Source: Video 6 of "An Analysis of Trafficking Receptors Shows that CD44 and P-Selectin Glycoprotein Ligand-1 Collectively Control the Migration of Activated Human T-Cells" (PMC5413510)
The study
The authors examine which surface glycoproteins of activated human T-cells act as ligands for E-selectin, using biochemistry, siRNA knockdown and flow-chamber assays.

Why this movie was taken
It belongs to a set comparing T-cells given different siRNAs (scrambled control, CD44, PSGL-1, double, triple, CD43). Here primary human T-cells, activated in culture and treated with bromelain, received the double siRNA against CD44 and PSGL-1. About 24 h later, live cells were perfused in calcium-containing buffer over a confluent monolayer of CHO cells expressing E-selectin (CHO-E) in a parallel plate flow chamber. The protocol was 0.3 dyn/cm2 for 2 min, then steps from 1 to 5 dyn/cm2 every 30 s; which part is shown is not stated. Single transmitted-light view; no fluorescent marker is described. Recorded at 1 frame per s and displayed at 5 frames per s, though file frames may not match recorded frames. No clock, scale bar or flow direction is given.

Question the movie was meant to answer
How do the perfused T-cells behave on the E-selectin-expressing monolayer as shear stress changes?

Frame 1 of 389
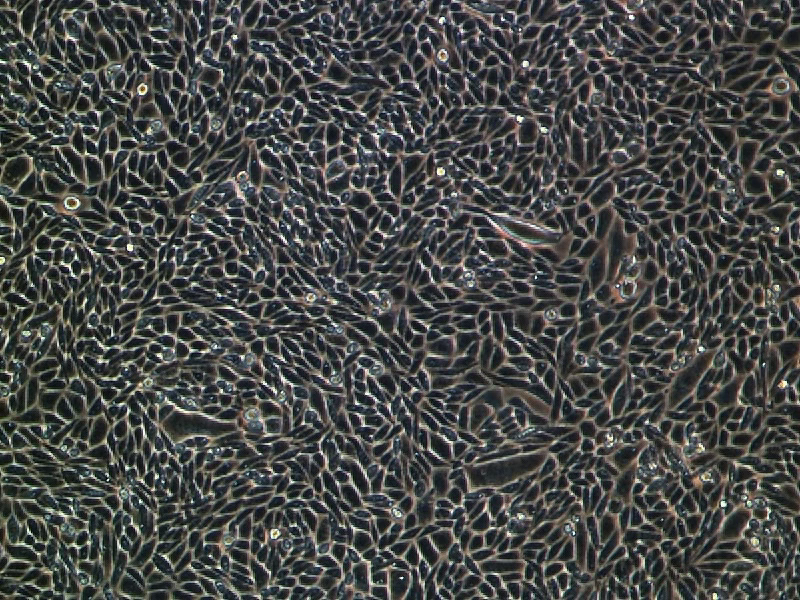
The CHO cells form the artificial vessel wall here: a confluent, cobblestone-to-spindle monolayer, its packed borders outlined by phase-type contrast, displaying E-selectin that an inflamed endothelium would normally supply. E-selectin's lectin domain needs calcium to grip sialyl Lewis X-type sugars, which activated T-cells carry on glycoprotein scaffolds. Those bonds form and break within fractions of a second, so in other flow studies a captured cell rolls, with new bonds forming at its front as old ones fail at its rear, slowing it enough for integrins to arrest it.

These T-cells received siRNA against CD44 and PSGL-1. Bromelain, a protease, was probably used to strip existing surface protein so that knockdown blocks its replacement. The test is whether remaining ligands, CD43 being an obvious candidate, can still capture cells and hold them as shear rises.

At this moment the substrate is essentially bare. The monolayer is continuous, with a few large, spread CHO cells among the small ones, and there is no crowd of T-cells on it. The scattered small, round, refractile bodies could be early T-cells, rounded or dying CHO cells, or debris; only movement will distinguish them. One frame cannot show rolling, or tell which shear step this is.

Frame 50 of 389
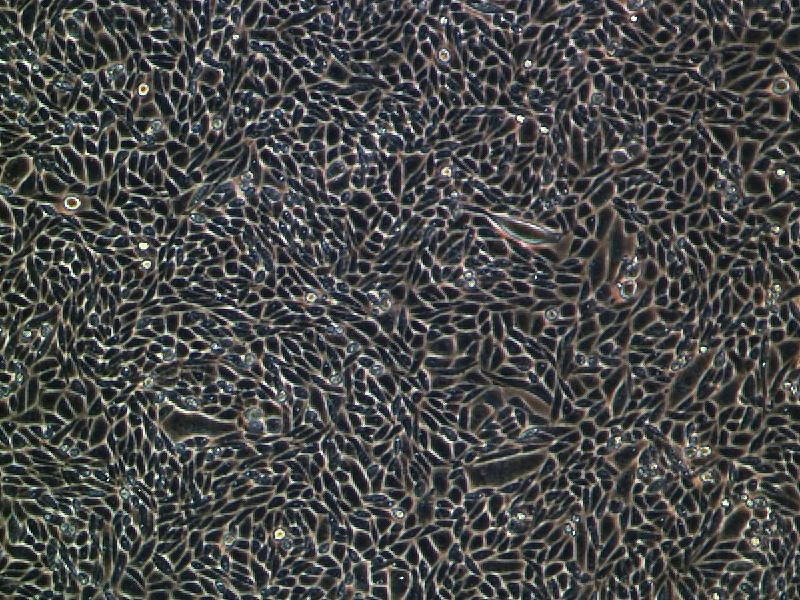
A few T-cells are tethered and creeping over the CHO-E surface, so losing most CD44 and PSGL-1 has not abolished adhesion completely. One T-cell enters the field and crosses about fourteen CHO cell widths while the monolayer stays still. Its travel is uneven, with slow creeping, one much faster stretch, then near-stalling beside another cell. That neighbour had itself crept forward one to two diameters and then stopped.

Several other bright round bodies shift the same way by a fraction of a diameter, mostly early, and then hold. That is how loosely anchored cells lean when flow loads them, so they need not be rolling T-cells.

Slow, stop-and-go travel fits rolling on few selectin bonds: each cluster holds briefly, then fails, and the cell slips until new bonds form. The remaining ligand could be CD43, residual CD44 or PSGL-1, or sialyl Lewis X on other carriers; in U937 cells with both CD44 and PSGL-1 knocked down, recruitment to E-selectin fell by 43% rather than to zero [PMC6770432].

Recruitment is sparse mainly because hardly any T-cells are passing: no streaks of unbound cells cross the monolayer. The scarcity therefore says nothing about the knockdown.

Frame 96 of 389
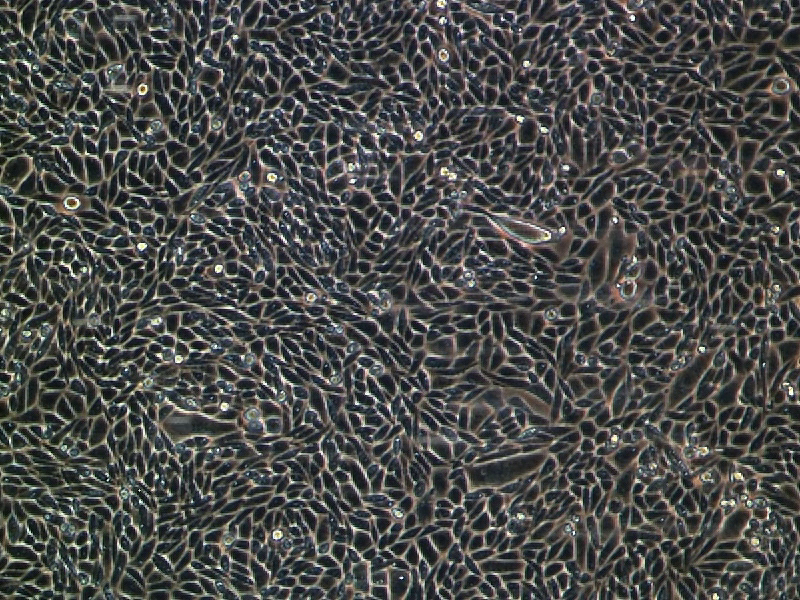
The main T-cell suspension now reaches this part of the chamber, and capture begins at once. Streaks of unbound cells appear over the monolayer within a few frames, at about frames 62 to 68, too fast to resolve as cells. From then on bright round T-cells accumulate on previously bare CHO-E, rising from one or two to at least twenty, some singly and some in small groups, so depletion of CD44 and PSGL-1 still permits fresh tethering from flow.

One of the paired T-cells leaves its stationary neighbour and travels about seven cell diameters, quickly at first and then in shorter, slower advances. A newcomer captured beside a cell cluster creeps only about a diameter. More E-selectin bonds or locally denser E-selectin could brake them, but the flow has also changed.

The round bodies that had leaned downstream recoil partly upstream just as the suspension arrives. They are probably loosely anchored cells acting as springs, and their recoil says that drag has fallen. A drop from a faster wash to the gentle loading flow would explain this, and would give new T-cells more time to form bonds. Dense streaks with rising capture therefore probably mark the start of the 0.3 dyn/cm2 phase.

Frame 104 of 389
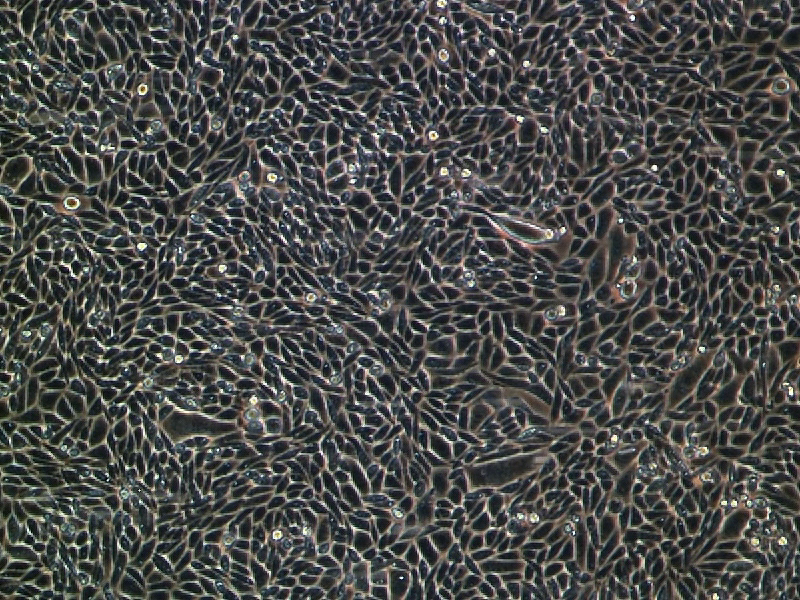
The T-cells are still rolling on E-selectin despite the double knockdown, and their speeds differ widely under the same flow. One T-cell barely moves at first, then slips several cell diameters before slowing to a crawl: probably its few load-bearing bonds failed together and it slid until new ones formed. Another creeps about three diameters at a fairly even pace until it reaches a raised, rounded cell body, the pattern expected when bonds are replaced about as fast as they break. Others advance one or two diameters, including one that pulls away from a close neighbour that stays put.

New cells join them, some beside cells already on the surface, while faint streaks of unbound cells show that perfusion continues. Attached T-cells may capture or slow passing ones, but these pairings could be chance. Several bright cells have not moved, which could mean firm arrest or that they belong to the monolayer. I see no clear wave of detachment, so nothing marks a shear step.

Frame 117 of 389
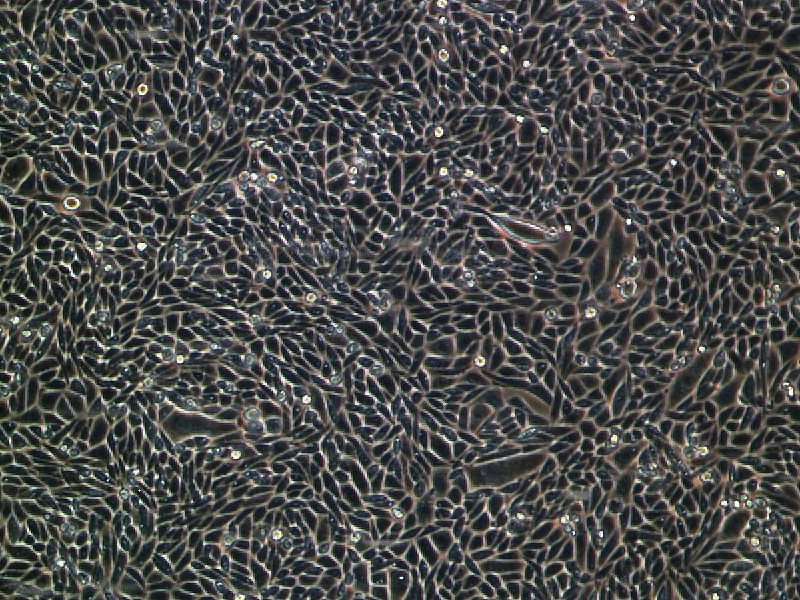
The remaining E-selectin ligands can still catch a T-cell from flow and brake it sharply. A newly captured T-cell slides about six cell diameters in its first moments over open monolayer, then creeps less than one diameter for the rest of the interval. Its first few bonds probably failed before enough formed to share the load, though locally denser E-selectin could also slow it.

Stalling proves reversible. The T-cell beside a rounded cell in mid-field sits nearly still, then pulls free, slips two to three diameters and slows again; the one that had reached a raised cell body also moves on, by about five diameters. Those pauses were therefore not lasting arrest, fitting transient selectin bonds or brief physical obstruction. Another creeps evenly until it meets a cluster.

Several new T-cells have attached, while one near the downstream edge rolls out of view. With streaks of unbound cells continuing and no mass release, capture still appears to outpace loss; no shear step is evident.

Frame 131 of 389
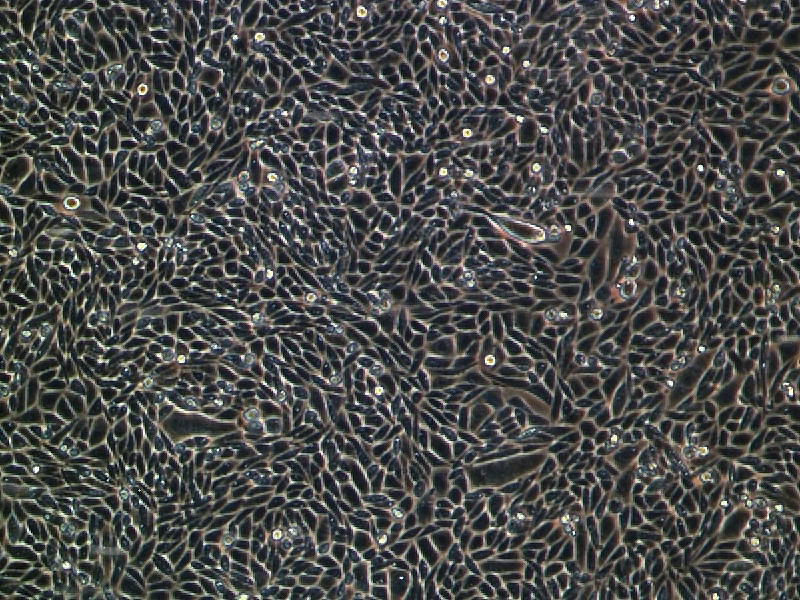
The double-knockdown T-cells keep tethering, and several now brake to near-stalling after a short travel, so their remaining ligands can still support very slow rolling. One cell rolls about three diameters, each advance shorter than the last, until it is almost still. Another creeps only one diameter, also slowing. A newcomer above the large elongated CHO cell slides about two diameters and then barely moves. Progressive braking probably reflects more E-selectin bonds sharing the load; integrin engagement or locally denser E-selectin could contribute.

Other cells remain weakly held. One almost motionless T-cell suddenly slips about six diameters, stalls, takes a short step and stalls again, as if a small bond cluster failed and re-formed twice. Another, near the upstream side, vanishes from its site, probably by release.

New cells attach in the upper field and beside a rounded cell in mid-field, with streaks of unbound cells continuing. Because fast and slow cells coexist, bond number probably matters more than a shared flow change, and no shear step is evident.

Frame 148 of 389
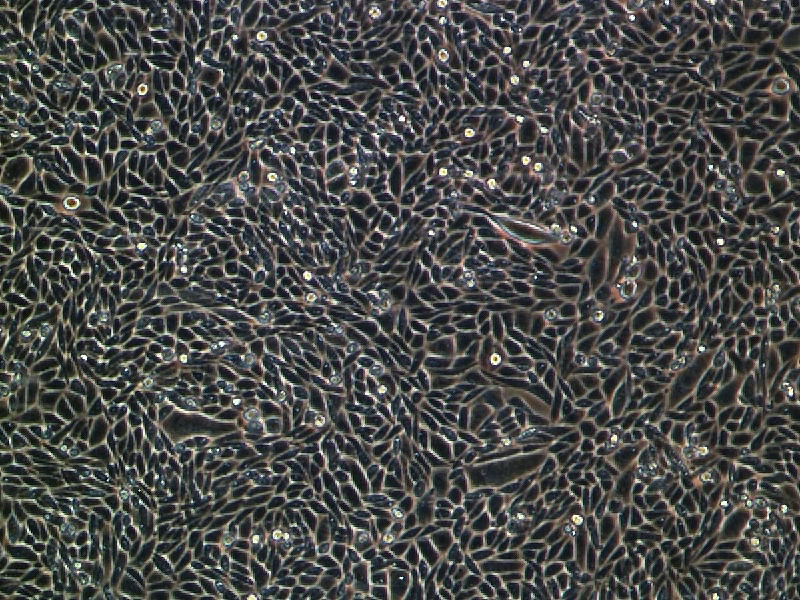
The remaining E-selectin ligands still favour capture over loss, and recruitment is most visible above the large elongated CHO cell. Two new T-cells attach there beside already slow ones, and each then creeps less than a diameter. The earlier newcomer in that group remains almost still, so its braking has lasted. Such grouping could reflect denser E-selectin, disturbed flow or help from bound cells, but chance remains possible.

Rolling continues to reverse between holding and slipping. One upper-field T-cell advances two to three diameters in shrinking steps, probably as more bonds share the load. By contrast, one at the tip of the elongated CHO cell hesitates, then passes around a round neighbour, and another lingers by a rounded cell before slipping about four diameters. The neighbour's bulk may have contributed to the first pause, while the later movement argues against firm arrest.

Streaks of unbound cells persist without a collective speed-up or release, so I see no shear step.

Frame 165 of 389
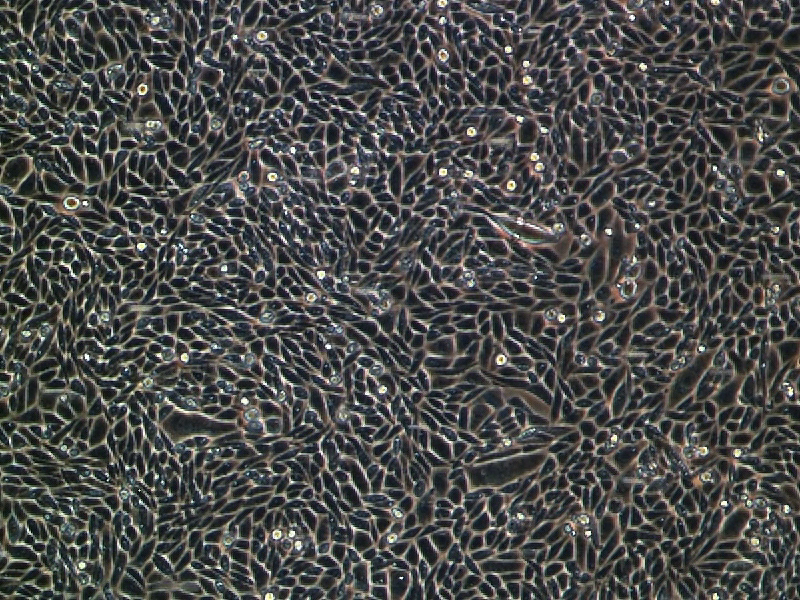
Rolling is still sustained by whatever E-selectin ligands remain, and T-cells now show how they pass obstacles without being trapped. Two leave the tip of the elongated CHO cell, where pausing had been possible; one brakes within a few diameters, while the other overtakes it and continues onto the large spread CHO cell. Below, a newly attached T-cell rolls up to a rounded cell, hesitates and works past it. These pauses are therefore probably partly physical, not only bond-dependent.

Other T-cells creep one to two diameters over the whole interval, and a few above the elongated cell barely move, consistent with more bonds sharing the load or firm arrest. New cells also appear near the downstream side.

An irregular, granular clump tumbles across the upper field, gaining speed. It is probably an aggregate or dying cell standing higher in the flow, so its acceleration is poor evidence for a shear step, especially as neighbouring T-cells do not speed up or detach together.

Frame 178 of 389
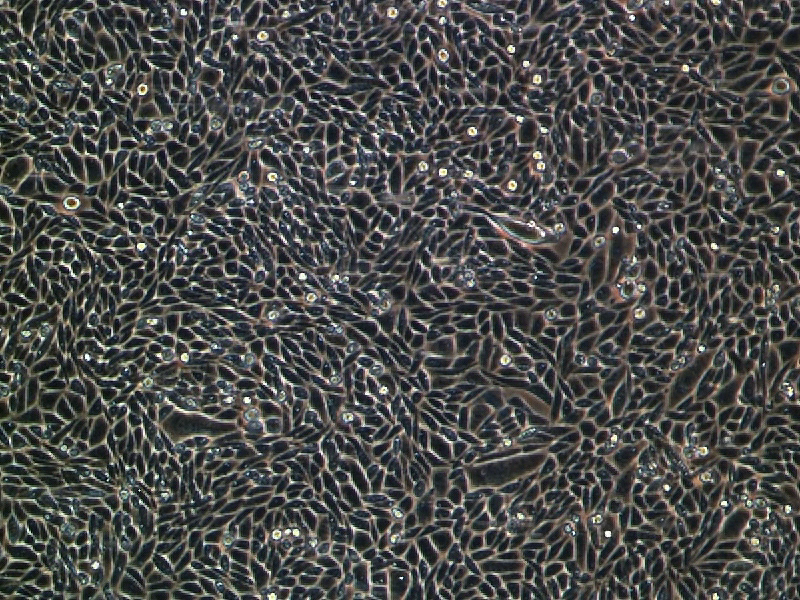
The T-cells' remaining ligands continue to brake rolling on E-selectin, and some cells now hold position for a long time. Above and upstream of the elongated CHO cell, one T-cell advances about seven diameters in mostly shrinking steps, until it barely moves. A companion briefly beside it does not stay at its side, so two cells in almost the same flow behaved differently, probably through different ligand display or chance bond formation rather than a change in shear.

In mid-field, probably the same T-cell slips several diameters, pauses beside a rounded cell, then slips again. Its downstream neighbour creeps a diameter or two and stalls against round bodies, so obstruction may help hold it. Several T-cells above the elongated CHO cell have hardly moved, which strengthens the case for arrest or very slow rolling, though integrins cannot be tested here.

Another T-cell attaches behind a slow one on the upstream side. Perfusion streaks persist without collective release, so no shear step is evident.

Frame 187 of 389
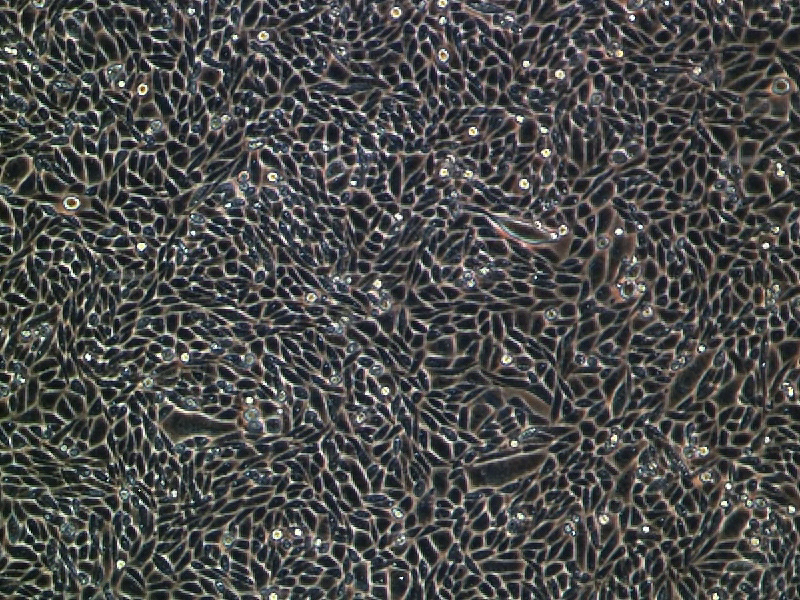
The T-cells' remaining E-selectin ligands still hold some cells almost motionless, but several apparent arrests now prove temporary, and the likely reason is a first small rise in shear. Above the elongated CHO cell, two T-cells keep their positions while three stalled neighbours restart. Two of these step forward about one diameter and hold again; the third moves slightly farther, then is no longer at its site, having released or slipped on. This weakens my earlier suggestion that the group was arrested, leaving the two unmoved cells as the best candidates.

Just upstream, the T-cell that had braked to near-stalling creeps up to one of these fixed cells and works around it over about three diameters, so contact does not pin it.

In mid-field, a stalled T-cell breaks loose and slides four to five diameters to a rounded cluster, while another creeps into the site it left. A new cell attaches over open monolayer and barely creeps.

From about frame 183 more of the attached T-cells are moving, roughly 44% per frame against 36% just before, and loosely anchored round bodies begin to lean downstream. That is 120 frames after the suspension arrived, matching the end of the planned 2 min at 0.3 dyn/cm2. The rise is modest, and individual bond failure still decides which cells go.

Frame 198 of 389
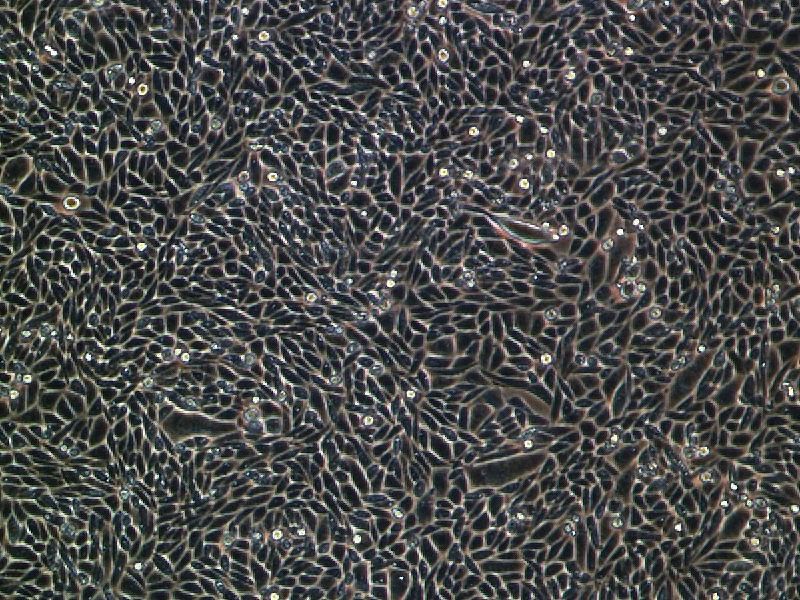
The T-cells' remaining E-selectin ligands still hold against a slightly stronger flow, but several apparent arrests again turn out to be reversible. In mid-field, below the elongated CHO cell, one T-cell is nearly fixed at first, then slides about four diameters, with its steps shortening toward the end. Another, farther upstream, starts from a similar stall and covers nearly three. A third steps forward at about the same time, then barely creeps as a follower draws alongside.

These restarts nearly coincide, and across the field the T-cells average about a sixth of a diameter per frame, up from roughly a tenth before. Unbound cells draw longer, fainter streaks, as expected when they travel faster during each exposure. Both fit shear that has risen modestly and stayed up. Yet several T-cells above the elongated CHO cell hold position, and one there only creeps about half a diameter, so the extra force does not overcome all adhesions, probably because bond numbers differ or integrins help.

A granular body passes those fixed cells over about seven diameters; it may be a damaged cell or aggregate. T-cells newly appear upstream, but departures now about match arrivals, so accumulation has stopped without any mass release.

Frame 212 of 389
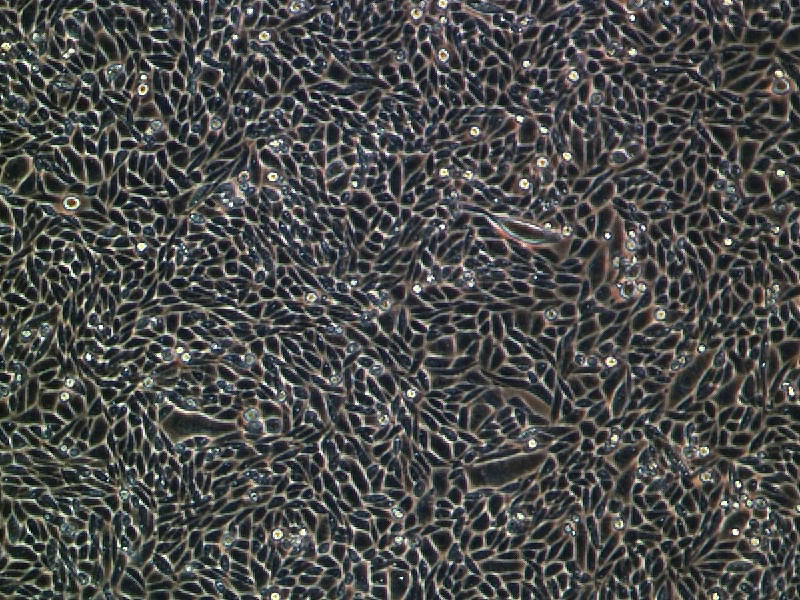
The T-cells' E-selectin ligands have adapted to the flow and again sustain stop-and-go rolling, and a close pair shows how independently cells restart. In mid-field, below the elongated CHO cell, the leader creeps for most of the interval, then slips about two diameters; its nearly fixed follower makes a similar slip only afterwards. Separate failure of small bond clusters explains this staggering better than one flow pulse.

For much of the interval the field is quieter: between about frames 203 and 211 mean speed returns close to its earlier level. New bonds forming under the higher load, and loss of the weakest cells, would both produce such settling.

Farther downstream, the T-cell that had just restarted slides about four diameters to two round bodies, then works past them more slowly, totalling about six diameters. Contact again delays rather than pins it. Above the elongated CHO cell, two T-cells creep forward one to two diameters while four stay fixed, so those four remain the best candidates for firm arrest or very dense bonding.

Some lower-field T-cells are missing from their former sites and new arrivals are few, so losses now exceed capture. No further rise in shear is evident until the last frame or two.

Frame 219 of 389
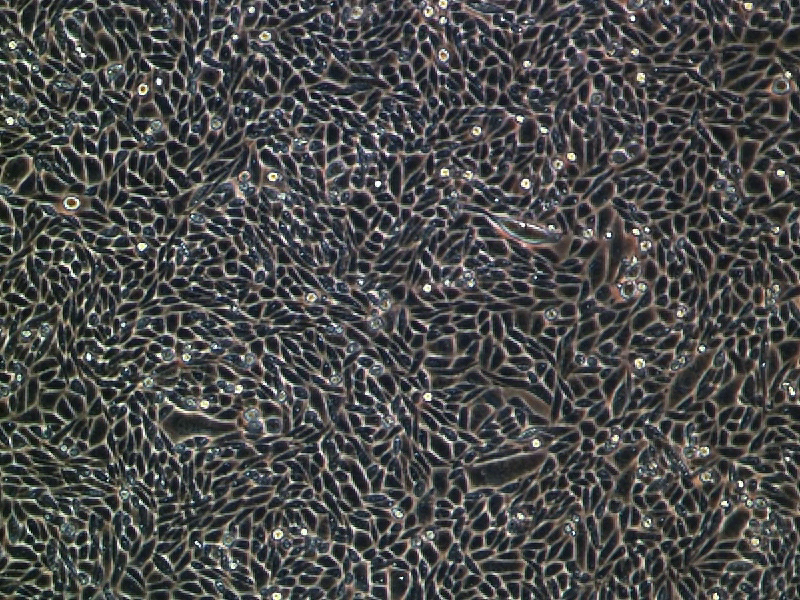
Many attached T-cells now slip together, the clearest sign so far that shear has stepped up. At about frame 213 their mean speed doubles, from roughly a tenth to a fifth of a diameter per frame, and the share moving in any frame rises from about 38% to 55%. Loosely anchored round bodies lean farther downstream at the same moment, so the cause is added drag rather than chance bond failure. This falls one planned 30 s step after the first rise.

The remaining E-selectin ligands still give every grade of hold. Above the elongated CHO cell, an upper-field T-cell barely creeps, then abruptly slips about four diameters, and its next steps shrink until it is nearly still again, six diameters downstream. A load-bearing bond cluster failing together, with new bonds then sharing the force, would do this; in rolling neutrophils each break of a load-bearing tether likewise throws the cell forward [PMC4928115]. Another T-cell near the tip of that CHO cell creeps, then moves about two diameters late in the interval.

Two mid-field T-cells roll more steadily, over about two and nearly three diameters. Three T-cells above the elongated cell remain fixed and a fourth only inches forward.

A new T-cell attaches upstream, while a close pair has left its site. Gains and losses are roughly equal, so the step makes cells slip without stripping them off.

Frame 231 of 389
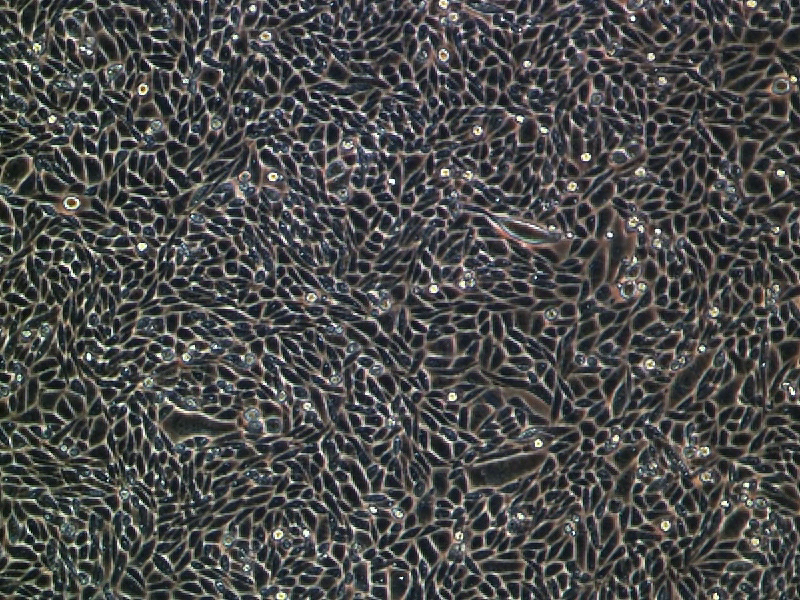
The remaining E-selectin ligands support faster rolling under what is probably a sustained higher shear: about half the T-cells move in any frame, and unbound cells draw longer streaks than in the loading phase. One pair shows that contact between T-cells need not slow or hold them for long. Beside the granular round bodies at the end of a large spread CHO cell, a faster T-cell catches a slower leader. The two creep almost side by side, then the follower slips ahead by about five diameters. The leader is no longer evident beside it, so it probably released. The raised bodies may have braked both cells, but different bond numbers could explain why they part.

Over open monolayer in mid-field, a T-cell advances nearly two diameters, then in shrinking steps, fitting more bonds sharing the load. An upper-field cell also steps once and then barely moves, while a downstream one slips about four diameters. A newcomer in the lower field creeps roughly one diameter.

Several T-cells above the elongated CHO cell remain fixed, though one neighbour has left its site. Holding, slipping and fresh attachment continue side by side, with no new shared surge, so shear is probably steady within this interval.

